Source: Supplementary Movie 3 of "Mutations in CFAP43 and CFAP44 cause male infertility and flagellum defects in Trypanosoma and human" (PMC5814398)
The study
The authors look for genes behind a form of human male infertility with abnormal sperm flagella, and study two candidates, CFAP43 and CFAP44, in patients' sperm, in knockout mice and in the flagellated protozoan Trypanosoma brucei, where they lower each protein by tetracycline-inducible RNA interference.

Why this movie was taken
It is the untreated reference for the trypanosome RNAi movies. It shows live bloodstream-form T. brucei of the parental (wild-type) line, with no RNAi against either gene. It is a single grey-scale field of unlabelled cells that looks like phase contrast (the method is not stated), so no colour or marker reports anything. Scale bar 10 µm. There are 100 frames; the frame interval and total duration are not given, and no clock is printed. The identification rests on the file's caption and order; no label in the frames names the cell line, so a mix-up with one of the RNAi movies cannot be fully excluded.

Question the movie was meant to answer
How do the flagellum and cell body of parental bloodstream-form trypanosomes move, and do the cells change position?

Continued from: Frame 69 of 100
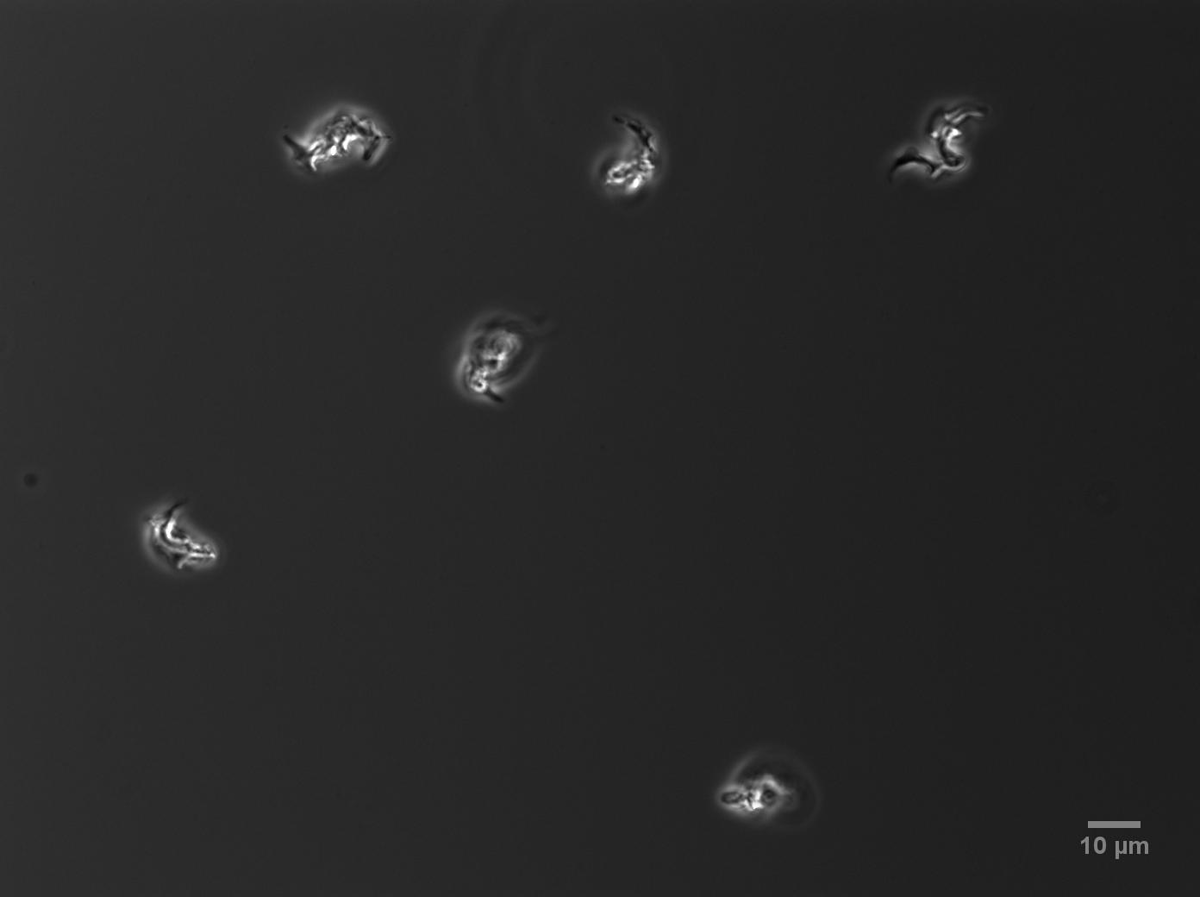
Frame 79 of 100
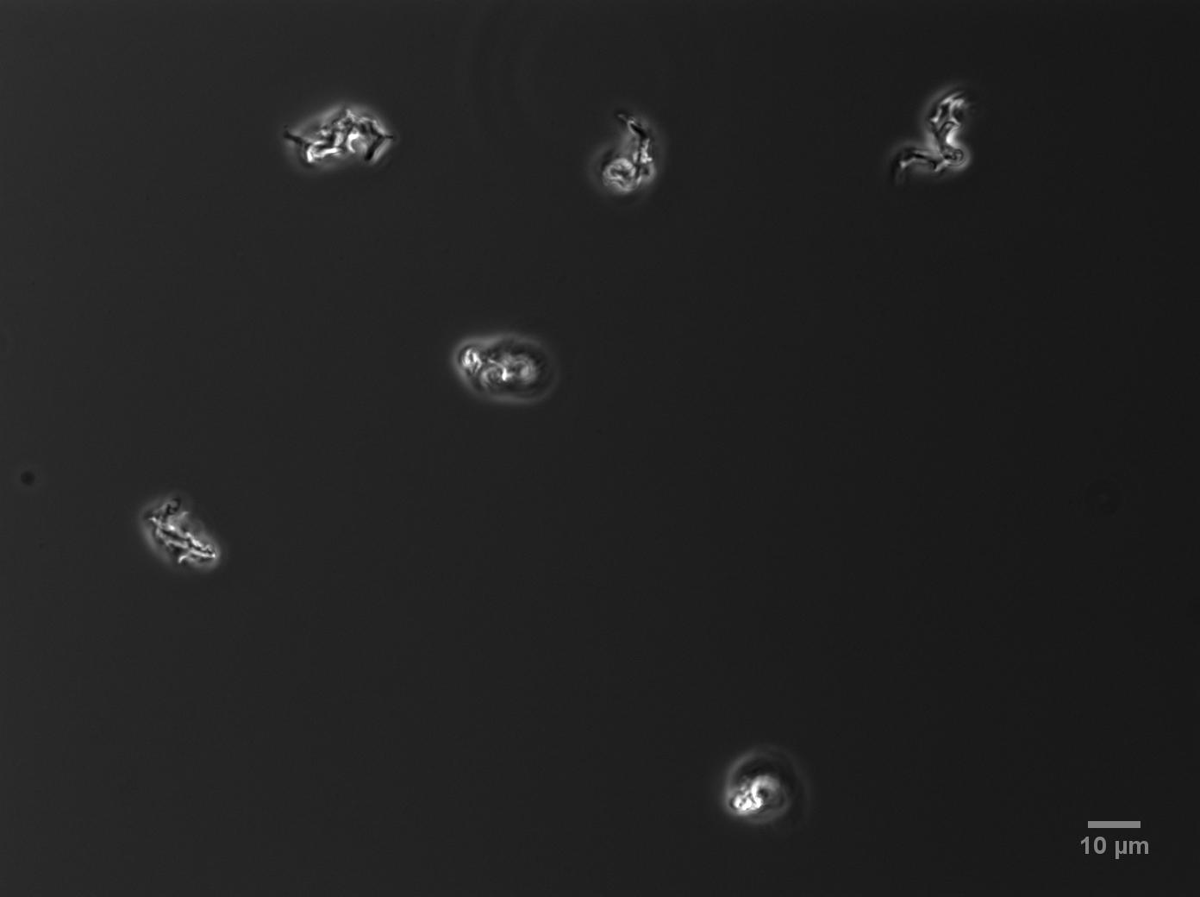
The central cell turns steadily in one direction, by roughly 60°, while its centre moves only about 2 µm, probably because flagellar torque turns the body without net thrust. This turn builds over many frames, far slower than the flagellar bends. Midway the ringed end sharpens and the body lies nearly level, then that end blurs again. The same opposite end stays sharp, which supports a wobbling turn over end-over-end flipping. Neighbouring cells do not turn with it, so bulk flow is an unlikely cause. Its dark process folds into a knob, while a faint one comes and goes at the far end, leaving joined daughters possible.

The upper-middle cell curls its folded end into a ring about 6 µm across, loosens it and re-forms it, while its other arm persists. The V-shaped cell extends one arm, then folds it into a narrow loop about a fold that shifts only about 1 µm here. The lower-left cell repeats its fold-and-release cycle and slows, advancing less than 1 µm, and the bottom cell foreshortens, probably tilting more steeply. No cell swims away, and wave direction remains unresolved.

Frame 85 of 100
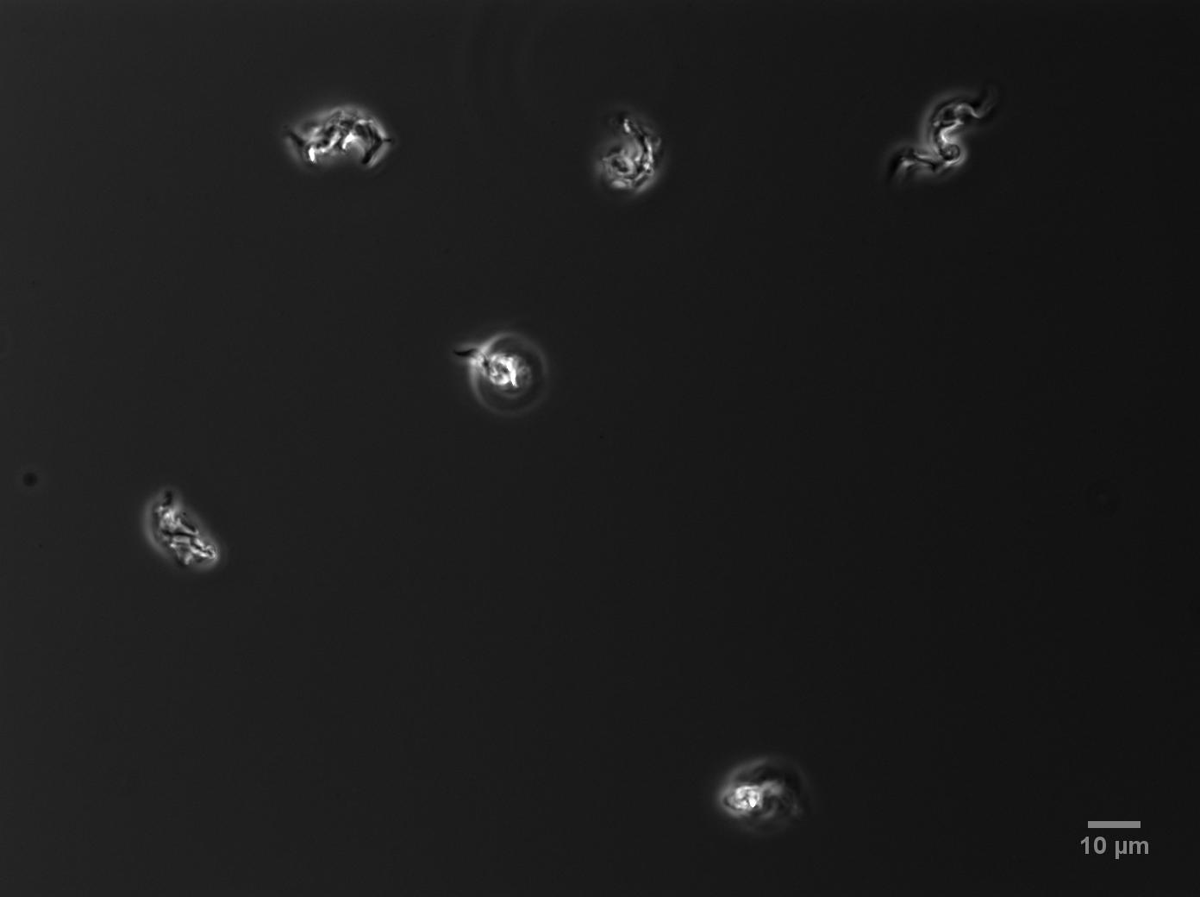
The central cell tips back toward end-on within about three frames and then holds that pose, probably because flagellar torque swings its out-of-focus end deeper. Its oval outline rounds into a halo about 15 µm across, while the same opposite end stays sharp and the centre barely moves, again favouring wobble over flipping. The compact knob at the sharp end opens into a dark process about 5 µm long. This process keeps its shape for the last four frames as it swings gradually by roughly 30°. Such slow, nearly rigid motion could be a tapered posterior end carried round by the body, so my reading of its folding as an active flagellar bend is less secure; a flagellum in a slow phase, or beats hidden by sparse sampling, could look the same.

The V-shaped cell unfolds its narrow loop into a thin outward tip around the fixed fold. The bottom cell lengthens again, probably leaning back toward level. The lower-left cell opens its C and closes to a spindle. No cell swims away, and wave direction remains unresolved.

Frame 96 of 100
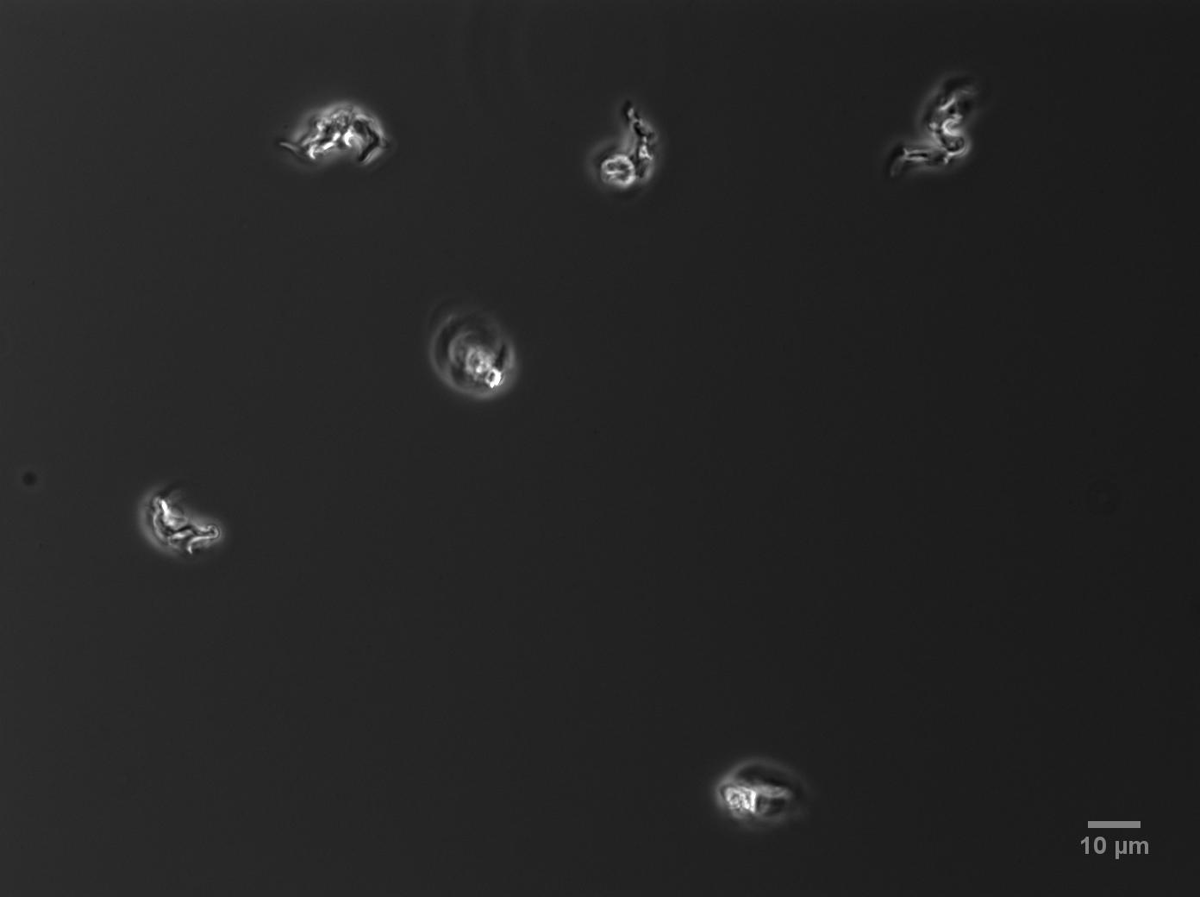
The central cell pivots about its focused end, probably because flagellar torque tips the deeper end across an upright pose. The focused end shifts only 2–3 µm, but the halo around the blurred end passes through near-concentric rings and ends about 8 µm away, leaning the opposite way. This repeats the earlier crossing with no focus exchange, so it supports wobble. Such a fixed pivot could mean weak adhesion to the glass, or just a balance of forces.

The dark process swings from outward to upright within four frames, fades, then reappears further round. Seen end-on, this could be the body rolling about its long axis or a flagellum beating, so the slow, rigid motion that suggested a posterior end did not last.

The upper-middle cell unfolds one arm while its other end re-forms the roughly 6–7 µm ring seen before, evidently a favoured bend. The V-shaped cell refolds its outer tip while its fold moves about 2 µm, and the lower-left cell reopens its C and advances nearly 2 µm, about 13 µm from where it began. No cell swims rapidly, and wave direction remains unresolved.

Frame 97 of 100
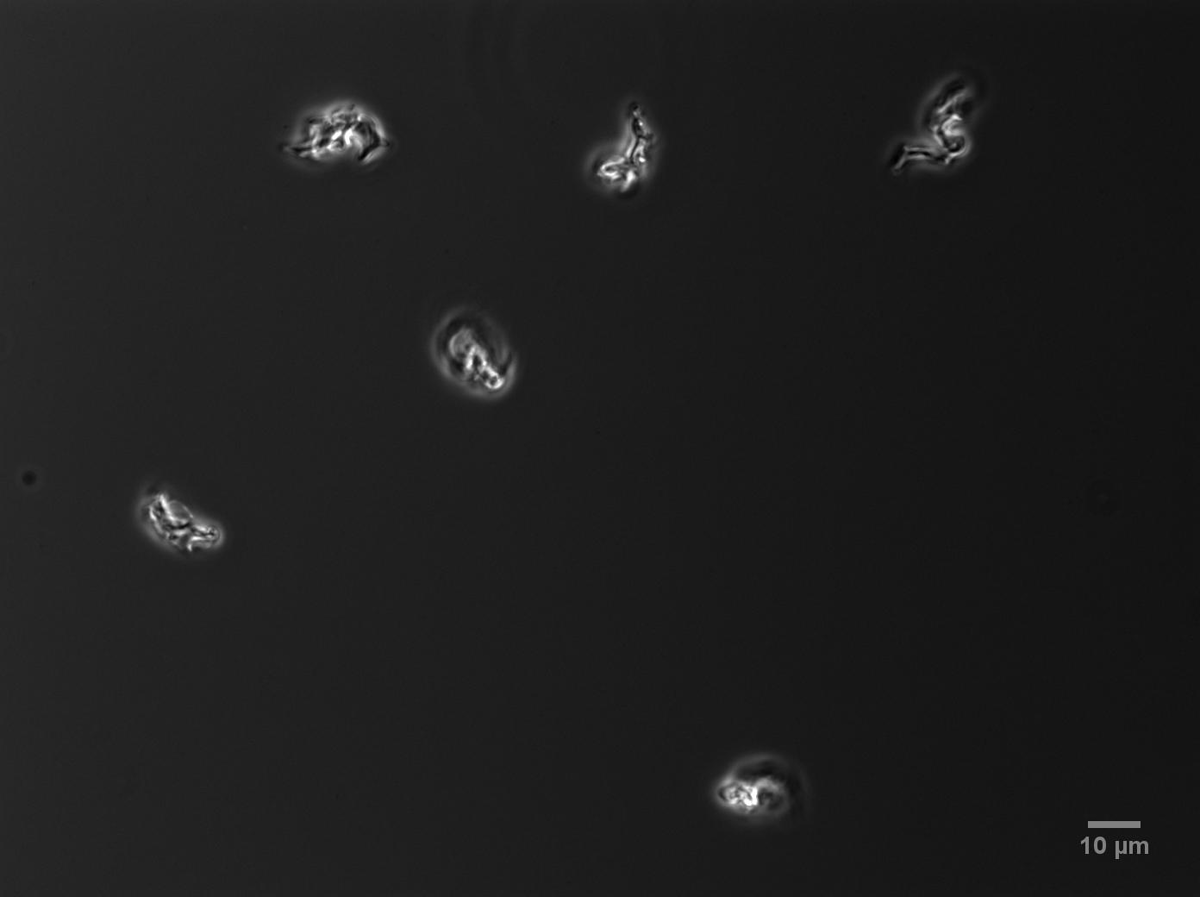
The upper-middle cell releases its tight curl within one frame, probably because the flagellar bend that closed it has passed or reversed and the elastic corset helps the body spring open. The roughly 7 µm ring becomes an irregular open fold, while the attached arm keeps its line and straightens only slightly. The ring is therefore a transient bend that this end keeps returning to, not a fixed rounded structure, although tilt of the loop could contribute.

The central cell continues to lean over from upright about its focused end, which stays within about 1 µm. Its concentric rings resolve into a narrow neck running to the blurred rounded end, again with no focus exchange, so wobble still fits best. Its dark process now lies thin and curved along that side, which could be a bend or body roll.

The lower-left cell draws in its raised thin end and closes its C, another fold-and-release, and the bottom cell arches again about its near end. The V-shaped cell barely changes. No cell travels, and wave direction remains unresolved.

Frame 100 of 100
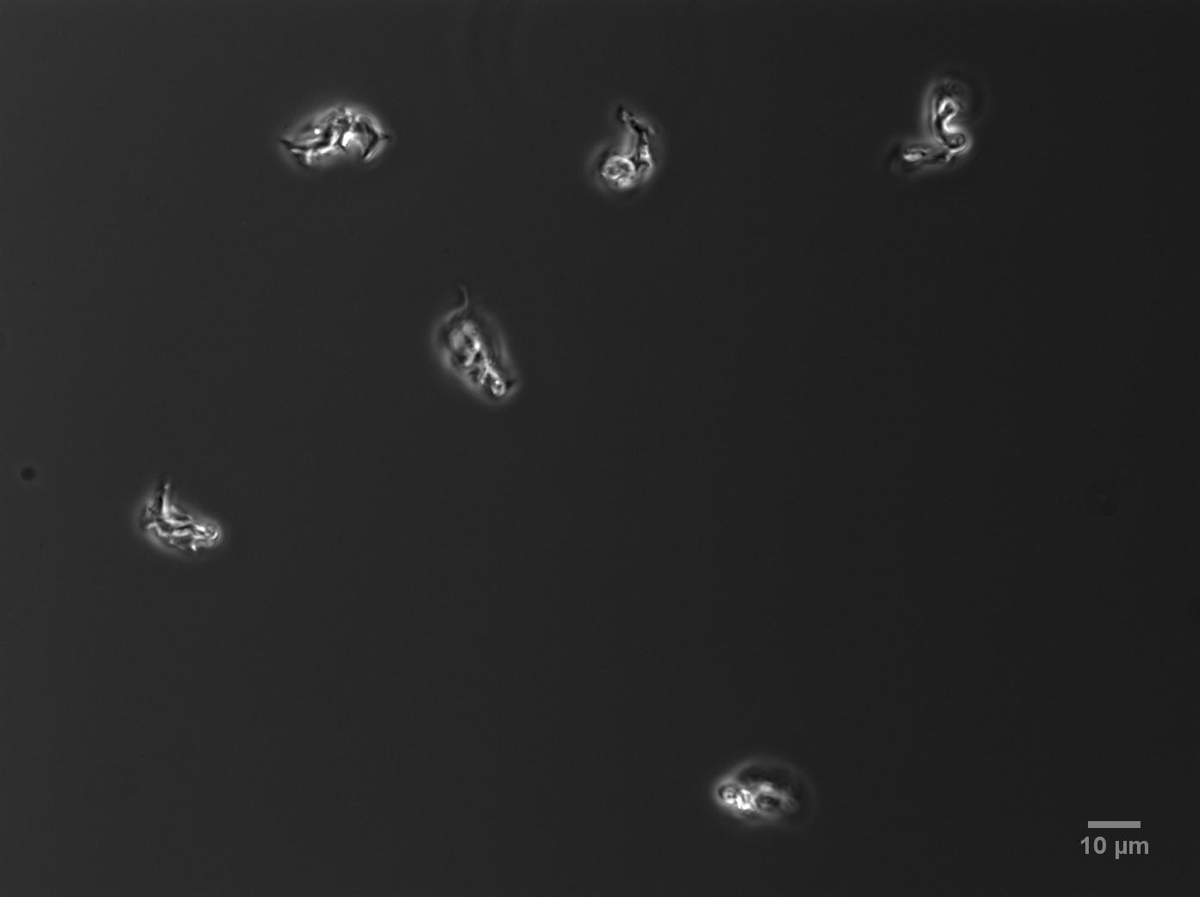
The central cell leans further toward level, probably under flagellar torque, and its deeper end brings a thin thread back into view: absent at first, then faint, then about 5 µm long with a gentle S-bend. It resembles the earlier thread at a rounded end, strengthening the case for a free flagellar tip there. The dark process persists at the opposite focused end, so a tapered posterior end and a second flagellum on a joined daughter both remain possible.

The upper-middle cell closes its open fold back into a ring about 7 µm across over three frames while its arm persists, supporting a recurrent bend. The lower-left cell uncurls its thin end from a hook to upright.

To the end, these cells beat, fold and turn, but progress is small and uneven: about 13 µm for the lower-left cell, 9 for the V-shaped, 8–9 for the central, 7 for the upper-middle, 5 for the bottom and 3 for the upper-left. The flagella are not paralysed; they convert little of their bending into travel. Opposed flagella on undivided bodies, an altered beat or tumbling could explain that. Wave direction and beat frequency remain unresolved.

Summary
These trypanosome bodies are driven by attached flagella, probably more than one on several. Dynein-driven sliding bends the axoneme; the bends deform the body, and the elastic corset probably helps it reopen. Times are frame numbers, as no interval is given.

All six stayed active from frames 1 to 100. Thin ends changed within one frame (14–15, 39–41), while bulkier bodies turned more slowly. The lower-left cell repeatedly folded and released its thin end. The central cell tilted once through level (14–22), then wobbled through near-end-on poses with the same end in focus (22–35, 53–69, 85–96). The upper-middle cell re-formed a ring (75, 79, 96, 100). The upper-left cell opened its blunt end into short arms (46–53).

Small steps added up. From frame 1 to 100 the lower-left cell moves about 13 µm on a nearly straight course toward its thin end, the V-shaped about 9, the central 8–9, the upper-middle 7, the bottom 5 and the upper-left 3. The whole V turns by roughly 70° in one sense, and its fold travels about 11 µm, ruling out lasting adhesion there.

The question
The movie shows that flagella and bodies bend, fold, wobble and turn, and that cells change position slowly, by 3–13 µm. All shift in broadly the same direction, but drift explains little of it: a small suspended particle beside the central cell wanders about 2 µm the other way (frames 4–72). Slow swimming is likely for the lower-left cell, though flow that varies with depth is possible. Wave direction, beat frequency and speed cannot be read.

Whether this is the parental line is doubtful. The files listed as Movies 4 and 5 show sperm, and the one listed as Movie 1 shows trypanosomes, so captions and files do not match. That Movie 1 file has mostly slender single spindles that move 16–40 µm in 100 frames, with about four times the displacement per frame and larger shape changes. The file listed as Movie 2 has bulky, multi-stranded trypanosomes more like these. The present cells are therefore probably RNAi-induced; if the trypanosome files follow caption order, this is the CFAP44 knockdown. The displacement comparison assumes similar frame intervals, but the bulky shape does not depend on it. Until the line is confirmed, this movie should not serve as the normal reference.

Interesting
First, several bodies look undivided. The central cell shows two fine processes at one end (frames 2, 44), and the V-shaped cell works both ends around a fold, with a contour of roughly 35 µm (frame 15). In bloodstream forms, knockdown of the flagellar regulator trypanin blocks cytokinesis and gives clusters joined at their posterior ends, then multiflagellated masses (PMC1579245); CFAP43 or CFAP44 loss might act likewise. Ordinary late division is the alternative. I am moderately sure of extra flagella; labelling DNA and the paraflagellar rod would count them.

Second, vigorous bending yields little travel. Flagella on one body may pull against each other, or the beat itself may be altered; wild-type cells mostly swim persistently, while mutants of the nexin–dynein regulatory complex tumble almost continuously (PMC9536576). High-speed imaging early in induction, before division fails, would separate the two.

Third, the upper-middle cell returns to a ring 6–7 µm across while its other arm persists. The beat or corset may favour that curvature at one end. I am fairly sure it recurs, but unsure why; demembranated, non-beating cells would show whether the curvature is built in.

